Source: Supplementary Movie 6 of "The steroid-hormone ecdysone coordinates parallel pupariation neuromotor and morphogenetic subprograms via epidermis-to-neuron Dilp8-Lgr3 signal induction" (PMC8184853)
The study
The authors film Drosophila melanogaster larvae at the end of the third instar as they form the puparium (the hardened larval cuticle that encloses the pupa). They describe the movements involved and test how hormone and peptide signals control them. The salivary glands make a secretory glue that attaches the puparium to its substrate.

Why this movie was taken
It is part of the basic description of glue spreading behavior (GSB), in an animal with no treatment mentioned. Green is most likely Sgs3::GFP, a salivary gland glue protein fused to GFP under its own regulatory regions, so it reports where the glue is. The file has no detailed caption, so the marker and exact genotype are inferred from the text and frames; whether a muscle calcium reporter is also present is not stated. One whole larva, single panel. Printed text gives the playback speed (4X) and the stage ("pre-GSB" means before GSB). There is no clock or scale bar.

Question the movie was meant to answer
Where is the green signal over time, and how do the larva's shape, position and movements change alongside it?

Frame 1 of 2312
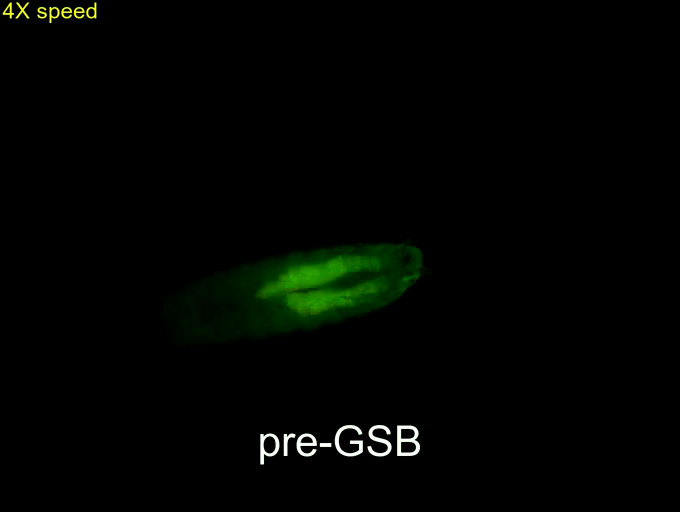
The paired salivary glands still hold the glue inside this larva: two elongated lobes bright with what is most likely Sgs3::GFP lie in the front half of the body and narrow toward the head. No glue pool is visible outside the animal, which fits the pre-GSB label. Faint signal at the head margin could be cuticle autofluorescence, scattered light or a trace of glue.

From other work, ecdysone first drives gland cells to make Sgs glue proteins and pack them into granules, then, near the end of the third instar, triggers exocytosis into the gland lumen. The secretion leaves through ducts that join and open at the mouth. The glue must then be expelled and spread beneath the body before it sets, so that the puparium sticks to its substrate. Body-wall muscles, working against the fluid-filled body cavity, probably supply the force, under control of the nervous system.

The glands look broad and full, so secretion into the lumen may already have happened, but at this resolution granules inside cells cannot be told from released glue. The dim body outline is still elongated, and one frame cannot show its movements. The movie can now test whether the glue's exit coincides with particular contractions and shape changes.

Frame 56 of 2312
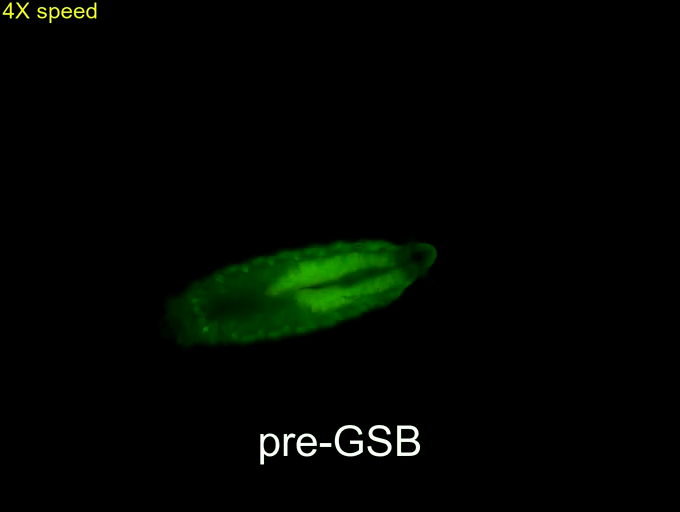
The larva stays nearly still with its glue retained, then its body wall changes abruptly by the current frame. The head reaches forward as a narrow tip and the glands move forward with it, while the tail end stays roughly in place. Both glands remain bright and broad, and no glue pool appears outside, so this movement has not visibly expelled the secretion.

At the same time the body wall brightens along almost its whole length, with repeated spots along both flanks. Glue secretion is unlikely to explain this, because the signal lies far behind the glands and appears at once along the body. A muscle calcium reporter responding to broad motor activation would fit both the signal and the movement, but no such reporter is confirmed. A change of focus, a posture shift or a cut in the film could also reveal the wall suddenly. Whether the signal rises and falls with later contractions should help decide.

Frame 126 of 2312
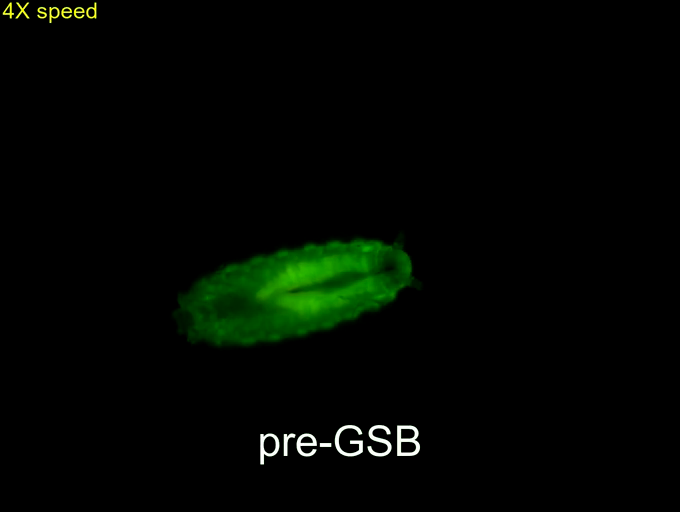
The larva contracts its body wall and pulls its head in while keeping its glue. Wall signal rises first, with the head still extended, and the flanks become scalloped segment by segment. The narrow head then broadens, turns blunt and draws back as the tail edges slightly forward, so the animal becomes shorter. The wall dims again by the current frame, although the head stays retracted.

This rise before shortening and partial fall afterward favours a muscle calcium reporter over the film cut or simple posture change considered earlier. Thicker, bunched tissue could still add to the brightness. Longitudinal muscles probably shorten the body against its internal fluid.

The small projections now flanking the head are probably the anterior spiracles, exposed as the front segments withdraw. In other work, such retraction helps shape the puparium. Both glands remain bright and no external pool appears, so this strong contraction alone has not visibly expelled the glue.

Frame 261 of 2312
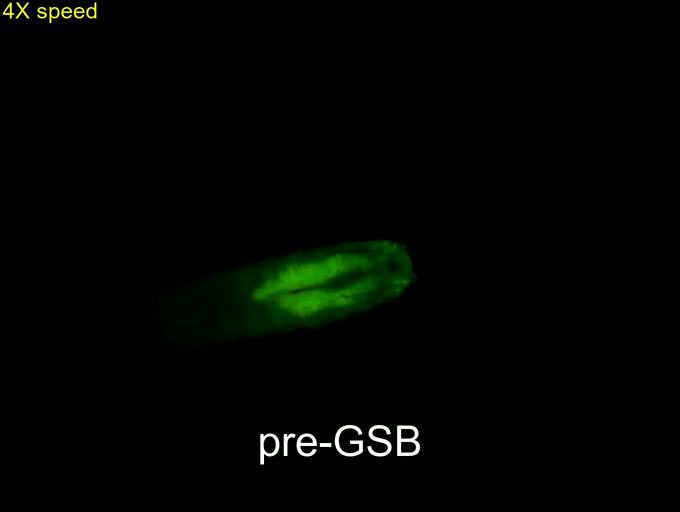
The larva relaxes its body wall after the strong contraction but keeps its head retracted. The wall signal falls quickly, lingering briefly at the tail, while the scalloped flanks smooth out and the tail settles backward, lengthening the animal. Dimming together with lengthening further supports a muscle calcium reporter: as calcium is pumped back into the sarcoplasmic reticulum, muscle tension falls and the internal fluid can push the body out again. Thinner, less bunched tissue could contribute to the dimming.

The recovery is uneven, since the front end stays blunt. Low tonic activity in anterior muscles, or cuticle that now resists re-extension, could hold it there; this movie cannot separate them.

A quiet pause follows. By the current frame, small bright spots appear on both sides of the head near the anterior spiracles, while the rear stays dark. This is probably local muscle activation starting at the front, though glue traces there cannot be excluded. Both glands keep their size and brightness, with no external pool, so the contraction and relaxation have caused no visible glue release.

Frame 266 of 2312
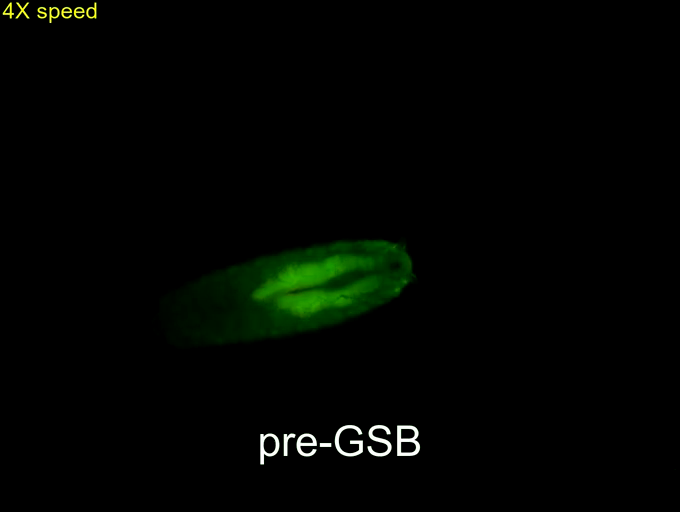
The larva now activates its body wall from the front toward the rear. The spots beside the head weaken within a few frames, while signal rises along both flanks beside the glands and then spreads more faintly toward the tail. The glands stay about equally bright, so a change in illumination or more light scattered from the glue is unlikely.

With a muscle calcium reporter, this pattern would mean that motor neurons are recruiting successive segments, as central circuits do in larval locomotion, although here the rise is broad and lacks a sharp travelling band. The body has hardly shortened and the head and tail stay almost in place, so the signal again precedes any large movement. Tissue bunching therefore explains this rise poorly.

The fading of most head spots favours brief muscle activity over glue traces, though a few remain on one side. The glands keep their shape and no glue appears outside.

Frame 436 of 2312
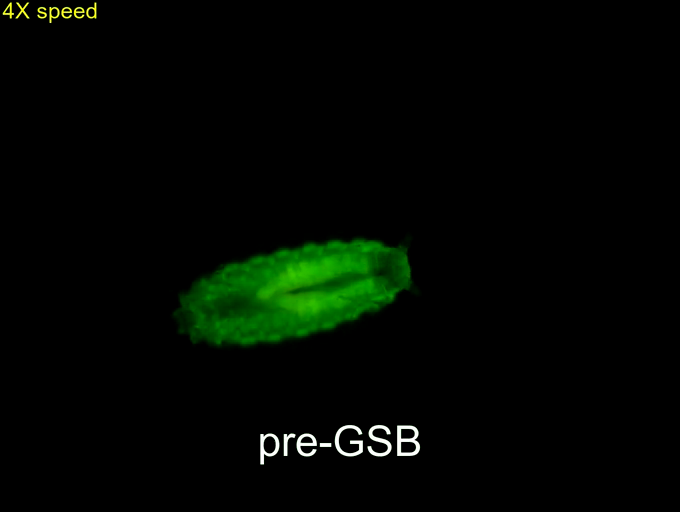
The larva repeats its earlier cycle of whole-body activation and head retraction, which suggests a recurring motor program. The front-to-rear activation seen last time stays weak, yet within about 20 frames the head pushes out again, lengthening the body by roughly 5%. Spots flare once more beside the head near frame 301, and the wall goes quiet only around frames 335–350, with the head still extended. That re-extension argues against stiffened cuticle holding the front back; lingering muscle tone fits better.

The wall then lights up along its whole length, its flanks scallop, and the head juts out as a narrow tip. Contraction of body-wall muscles probably pressurizes the body fluid and pushes out the still-compliant head before anterior muscles pull it in. The head then broadens and withdraws, exposing the probable anterior spiracles again, while the tail ends slightly forward. This time the wall remains bright after retraction, so activation probably continues.

The glands move with the front but stay broad, and no external pool appears. Even repeated strong contractions have not visibly expelled the glue, so expulsion probably needs an additional or different motor pattern.

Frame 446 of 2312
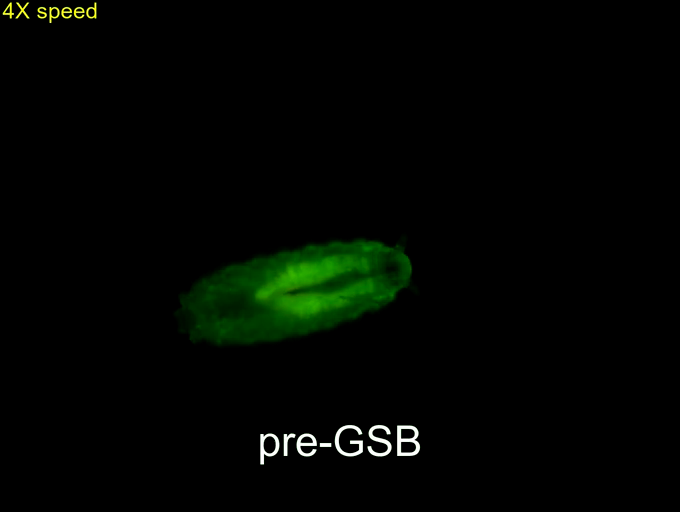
The larva ends its second strong contraction and relaxes its body wall, though it has not yet regained its length. Wall signal falls steadily and the scalloped flanks smooth out, most completely in the rear half, while the anterior flanks stay somewhat brighter and notched. The tail and the rear tips of the glands barely move. Dimming at nearly constant length weakens tissue bunching as the main explanation and favours falling muscle calcium, which would drop before the body re-extends. Activation therefore outlasted head retraction only briefly.

The rear dims somewhat more than the anterior flanks here, as it did at the start of the first relaxation. In that cycle the tail glowed again only several frames later, so this interval is too short to tell whether the order of relaxation differs between cycles. The squared head rounds into a dome without advancing, probably because anterior muscles slacken and the body fluid rounds out the soft cuticle, although some anterior tone may remain.

Both glands keep their size and brightness, and no glue pool appears outside, so this second cycle also ends without visible expulsion.

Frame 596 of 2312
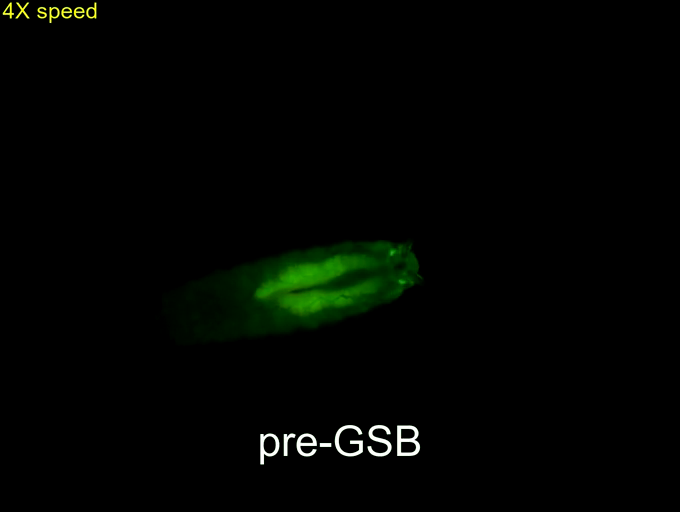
The larva completes its relaxation, rests, and then reactivates muscles at the front while still holding its glue. Wall signal falls quickly behind the glands, but a patch at the tail brightens again around frames 453–461 before it fades, as after the first contraction. Late activity in posterior muscles therefore seems to be a regular part of the cycle. The tail settles backward more slowly and the flanks smooth out. This lag fits calcium clearing from muscle before the body fluid and elastic cuticle restore length. The faint glow left around the glands is probably light scattered from the glue.

After a still pause, spots appear on both sides of the head near the probable anterior spiracles and then intensify, as the head narrows and pushes slightly forward. The rear stays dark. Similar spots followed the first cycle's pause, so their return supports local muscle activation over glue traces, and suggests that anterior motor circuits often wake first. Whether this spreads into a full contraction or fades, as before, is not yet clear.

Both glands stay broad and bright, and no pool appears outside.

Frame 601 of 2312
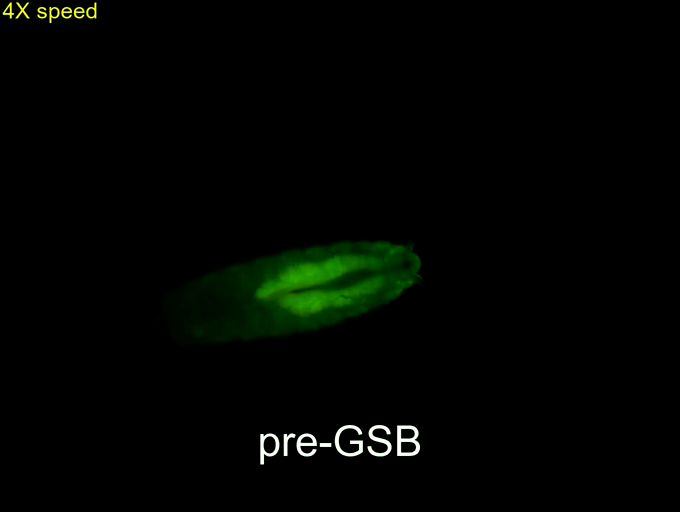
The larva's anterior activation now spreads into the body wall rather than fading in place. The paired spots beside the head dim within a few frames, while signal rises along both flanks next to the glands and, more weakly, behind them toward the tail. The same hand-over from head to flanks followed the first cycle's pause, so it looks like a repeatable motor sequence, probably central circuits recruiting anterior motor neurons first and then those of more posterior segments. The spots' quick loss on both sides again fits a brief calcium rise in muscle better than deposited glue.

The head edges forward very slightly while the tail and the rear tips of the glands stay in place, so activation again comes before any clear shortening. It is still weak, and last time such a rise died away, so a full contraction cannot be assumed. Both glands remain equally broad and bright, with no glue outside.

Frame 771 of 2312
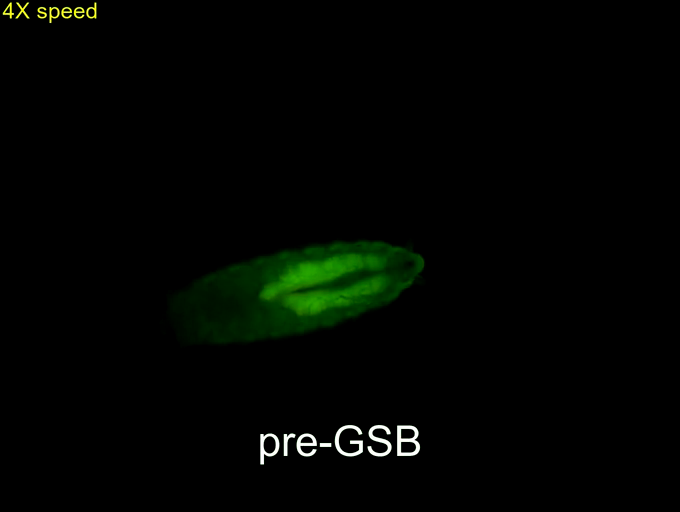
The larva's spreading activation again dies away without a full contraction, and local activity at the front continues before the whole body wall is recruited. The head first narrows and pushes forward for about 20 frames, then turns blunt and draws back, and spots come and go beside the probable anterior spiracles with further small head movements. Anterior muscles therefore seem able to work in small, repeated bouts, probably because their motor circuits have a lower threshold than those behind.

The rear stays mostly dim and still, except that a compact midline spot near the tail lights up around frame 697 and breaks into faint points before it fades. Its place away from the flanks suggests muscle of the hindgut or anal region, though this view cannot identify it.

By the current frame the wall has begun to brighten along its length, including behind the glands, and the flanks are scalloped. The head pushes out and the gland tips shift slightly forward, but the body has not yet shortened. This resembles the start of the two earlier strong contractions, before head retraction.

Both glands remain broad and bright, with no glue outside, so these anterior bouts have not visibly expelled it either.

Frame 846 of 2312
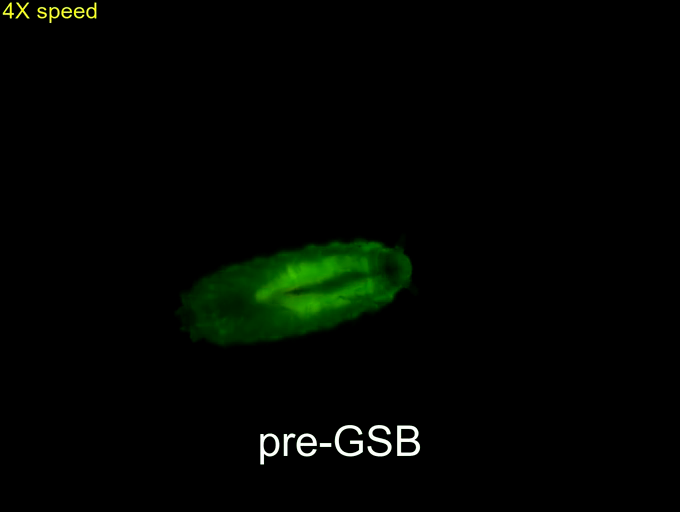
The larva completes a third strong contraction, which grows out of the mild activation seen last time, and still keeps its glue. The wall brightens quickly along its whole length and the flanks scallop deeply while the head juts forward. The head then broadens and withdraws more slowly, with wall signal staying high throughout, so muscle activation probably persists through head retraction. The signal then drops quickly, most clearly behind the glands, while the body remains short, about 8% below its length before the contraction.

The head end stays dimmer than the trunk even as it retracts. Longitudinal muscles farther back may therefore do much of the pulling, though weaker labelling or depth could also dim it.

The glands slide forward with the head, then back as it withdraws, as expected if their ducts and the moving body fluid couple them to the front. They remain broad and bright, with no pool outside. Three similar cycles suggest a repeating pre-GSB program that shapes the body without visibly expelling glue.

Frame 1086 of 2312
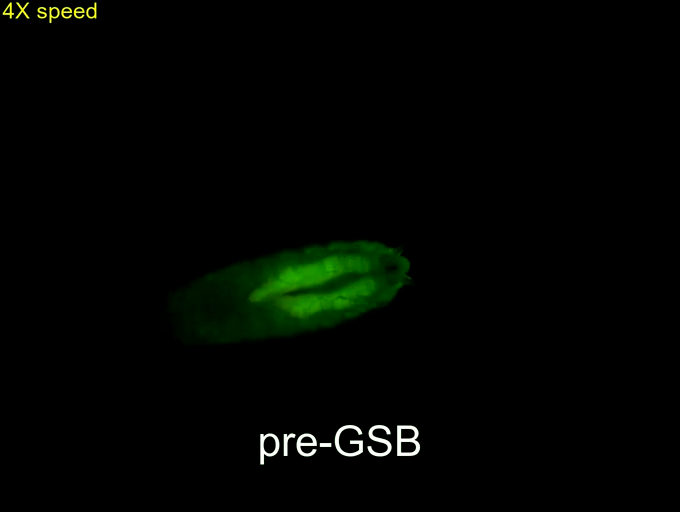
The larva relaxes after its third contraction, rests, and then restarts muscle activity from the front, with its glue still inside. Wall signal falls first behind the glands, except for a late glow at the tail around frames 853–861, as in the earlier relaxations. The tail then settles backward as the scalloped flanks smooth out. As before, muscle calcium probably clears before fluid pressure and the elastic cuticle restore body length. The recovery is incomplete: at rest the larva is now about 6% shorter than at the start, mainly because the head no longer returns as far forward. Repeated contractions are therefore probably reshaping the body toward the compact puparium.

Spots then return on both sides of the head while the rear stays dark. The blunt head narrows, and signal rises along the anterior flanks and, faintly, behind the glands. This repeats the earlier head-to-trunk order, which supports a patterned motor sequence rather than random twitching. The tail also edges slightly forward, so weak shortening may be starting, but earlier rises like this died away.

The glands shift slightly rearward with the front of the body. They stay broad and bright, with no pool outside, so this movement looks like displacement, not emptying.

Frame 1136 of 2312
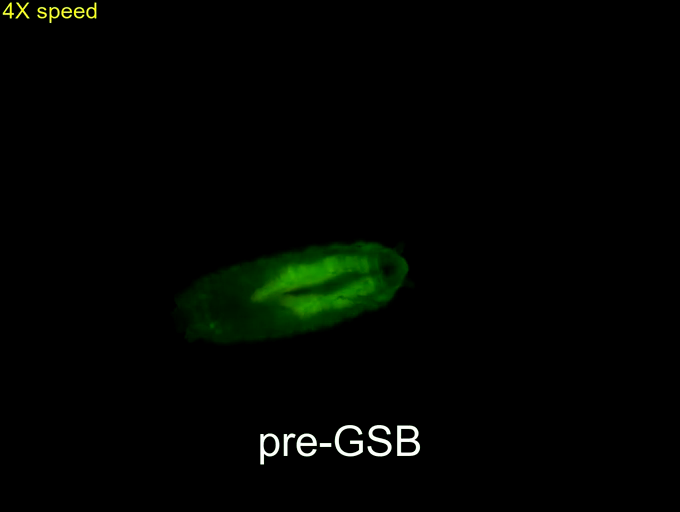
The larva's front-to-rear activation this time grows into a fourth whole-body contraction, though a weaker one, so the same anterior start can either fade or recruit the whole body wall. Motor circuits probably need to pass some threshold of excitation before the full program runs. Signal climbs along the flanks and reaches the tail, where the segments scallop and the tail edges forward, but behind the glands it peaks at only about two thirds of its earlier strength. The head pushes out only slightly as a dim, blunt tip while the trunk is brightest, then withdraws as the signal falls. This order again fits trunk muscles pressurizing the body fluid before the anterior segments are pulled in.

By the current frame the wall has dimmed sharply behind the glands, yet the body stays short, as after the previous two cycles. A few small spots persist near the tail, probably posterior muscles that relax late, as in the earlier cycles.

Both glands stay broad and bright and no pool appears outside, so this cycle too ends without visible expulsion.

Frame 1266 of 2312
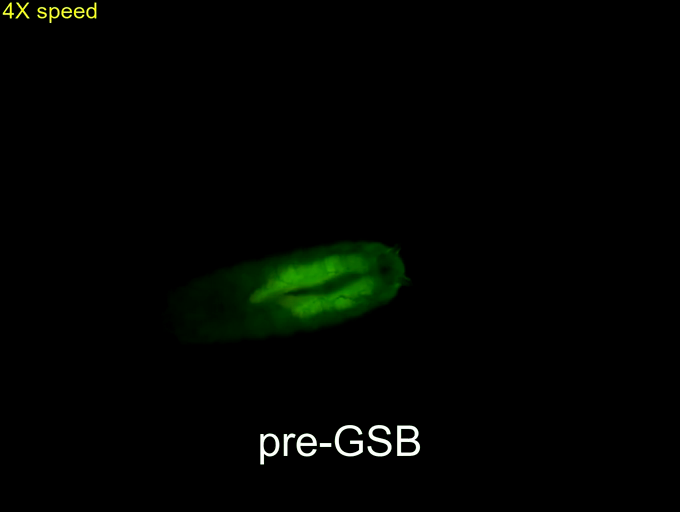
The larva relaxes after its fourth contraction, rests, and then starts another round of activity from the front, still holding its glue. The small spots near the tail fade early, along with the remaining wall signal. This favours late-relaxing posterior muscles over a fixed fluorescent structure, although loss of focus as the tail moves could also hide them. The tail then settles backward and the rear scallops smooth out, so length again recovers after the signal has fallen.

After the pause, spots appear on both sides of the head while the rear stays dark. Signal then rises along the flanks and, faintly, behind the glands. The head draws back slightly and broadens, leaving the probable anterior spiracles projecting at its corners, while the tail hardly moves. Anterior muscles can therefore probably retract the head locally, without shortening the whole body.

Both glands stay broad and bright, with no pool outside. Whether this start fades or recruits the trunk is not yet clear.

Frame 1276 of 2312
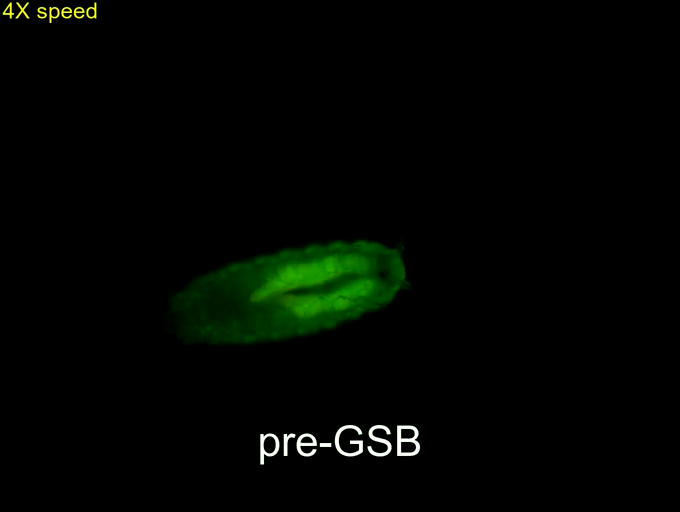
The larva's anterior activation now recruits the trunk, answering the question left open last time. Wall signal rises first on the flanks beside the glands, which become notched, and within a few frames it reaches the tail, where rows of small spots appear on a wall that had been dark. The glands brighten little, if at all, so the change belongs mainly to the body wall and fits calcium rising in successive segments as motor neurons fire from front to rear.

The animal has barely shortened: the tail and the rear tips of the glands stay almost in place. The scallops therefore probably reflect early muscle tension pulling on the cuticle within each segment, before the segments shorten together.

Unlike the earlier strong contractions, the head remains blunt and has not jutted forward. Anterior muscles, already active, may be holding it in against fluid pressure, or pressure may still be too low. No glue appears outside.

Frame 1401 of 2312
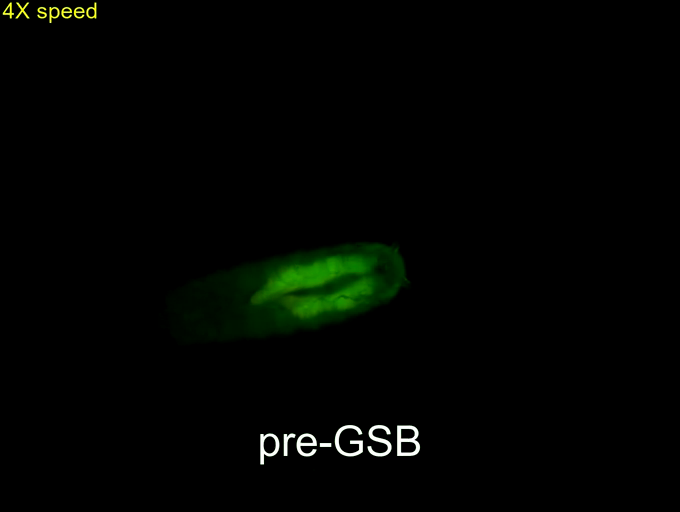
The larva shortens by about 5% and then lets this activation fade. The shortening is as large as in the fourth cycle, although wall signal behind the glands is only about half as strong. The tail edges forward while the flanks stay scalloped and the blunt head draws in without first jutting out. Trunk muscles therefore probably did not raise body-fluid pressure enough to push the front forward, or anterior tone held it in. This weakens a simple threshold for the whole program: motor output seems graded, probably depending on how many motor neurons fire and for how long.

Wall signal then drops, going dark behind the glands while the head margin and anterior flanks stay faintly lit. The tail settles back and the scallops smooth out, again fitting calcium clearance followed by passive recovery of length. The head regains only a little of its advance. The wall ends quiet, with the spiracles projecting less as the head rounds slightly forward.

Both glands keep their size, place and brightness, with no glue outside, so weaker contractions do not visibly expel it either.

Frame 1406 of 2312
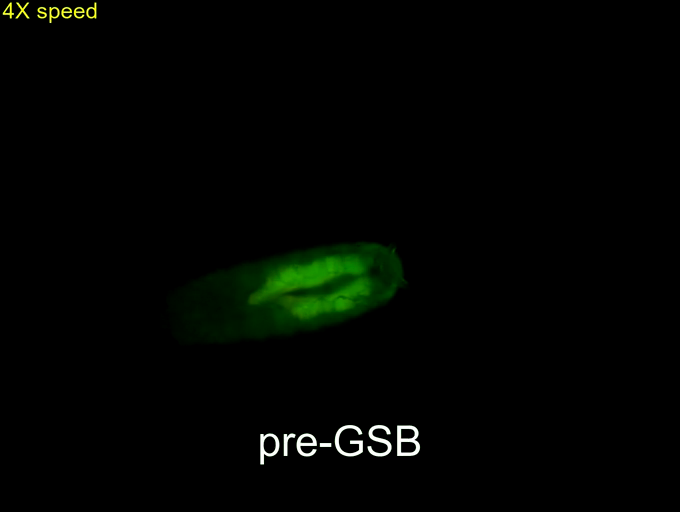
The larva begins another small bout of anterior muscle activity, drawing its head back slightly while the trunk takes little part. The head margin and the flanks beside the glands brighten a little, and the probable anterior spiracles stand out more sharply as the front end retracts. The wall behind the glands brightens only faintly, and the tail hardly moves. This fits a local calcium rise in anterior muscles pulling in the front segments, as in the earlier bouts, although the change is small and a slight shift in focus could contribute.

Both glands slide rearward with the head, including their rear tips, and keep their shape. They are probably carried by their ducts and the displaced body fluid rather than squeezed. They remain equally bright with no glue outside, so there is still no sign of expulsion. It is too early to tell whether this start will recruit the trunk.

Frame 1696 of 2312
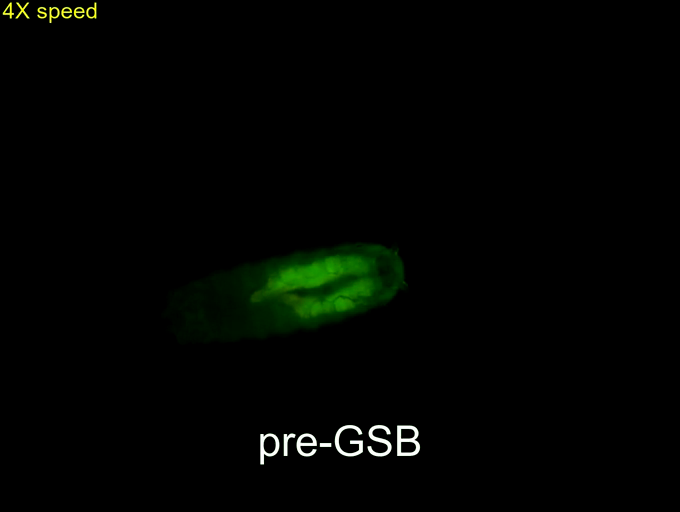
The larva passes through at least two more weak bouts of body-wall activity without a full contraction, and its glue stays inside. The start seen last time did recruit the trunk: the wall brightened to the tail, the flanks became notched and the tail edged forward slightly before the signal faded. A second, similar rise followed the pause. The head stayed blunt throughout, with the probable anterior spiracles exposed, so pressure was probably too low to push it out, or anterior muscle tone held it in.

During the second bout a compact midline spot lights up near the tail, in the same place relative to the tail as the brief spot near frame 697. It then opens into a faint ring and band of spots across the rear, which fades as the tail settles back. A fixed structure active on both occasions, such as muscle of the hindgut or anal region, fits the first spot best; the later band is probably posterior body-wall muscle relaxing late.

Both glands keep their size, place and brightness, with no pool outside, so there is still no visible step toward expulsion.

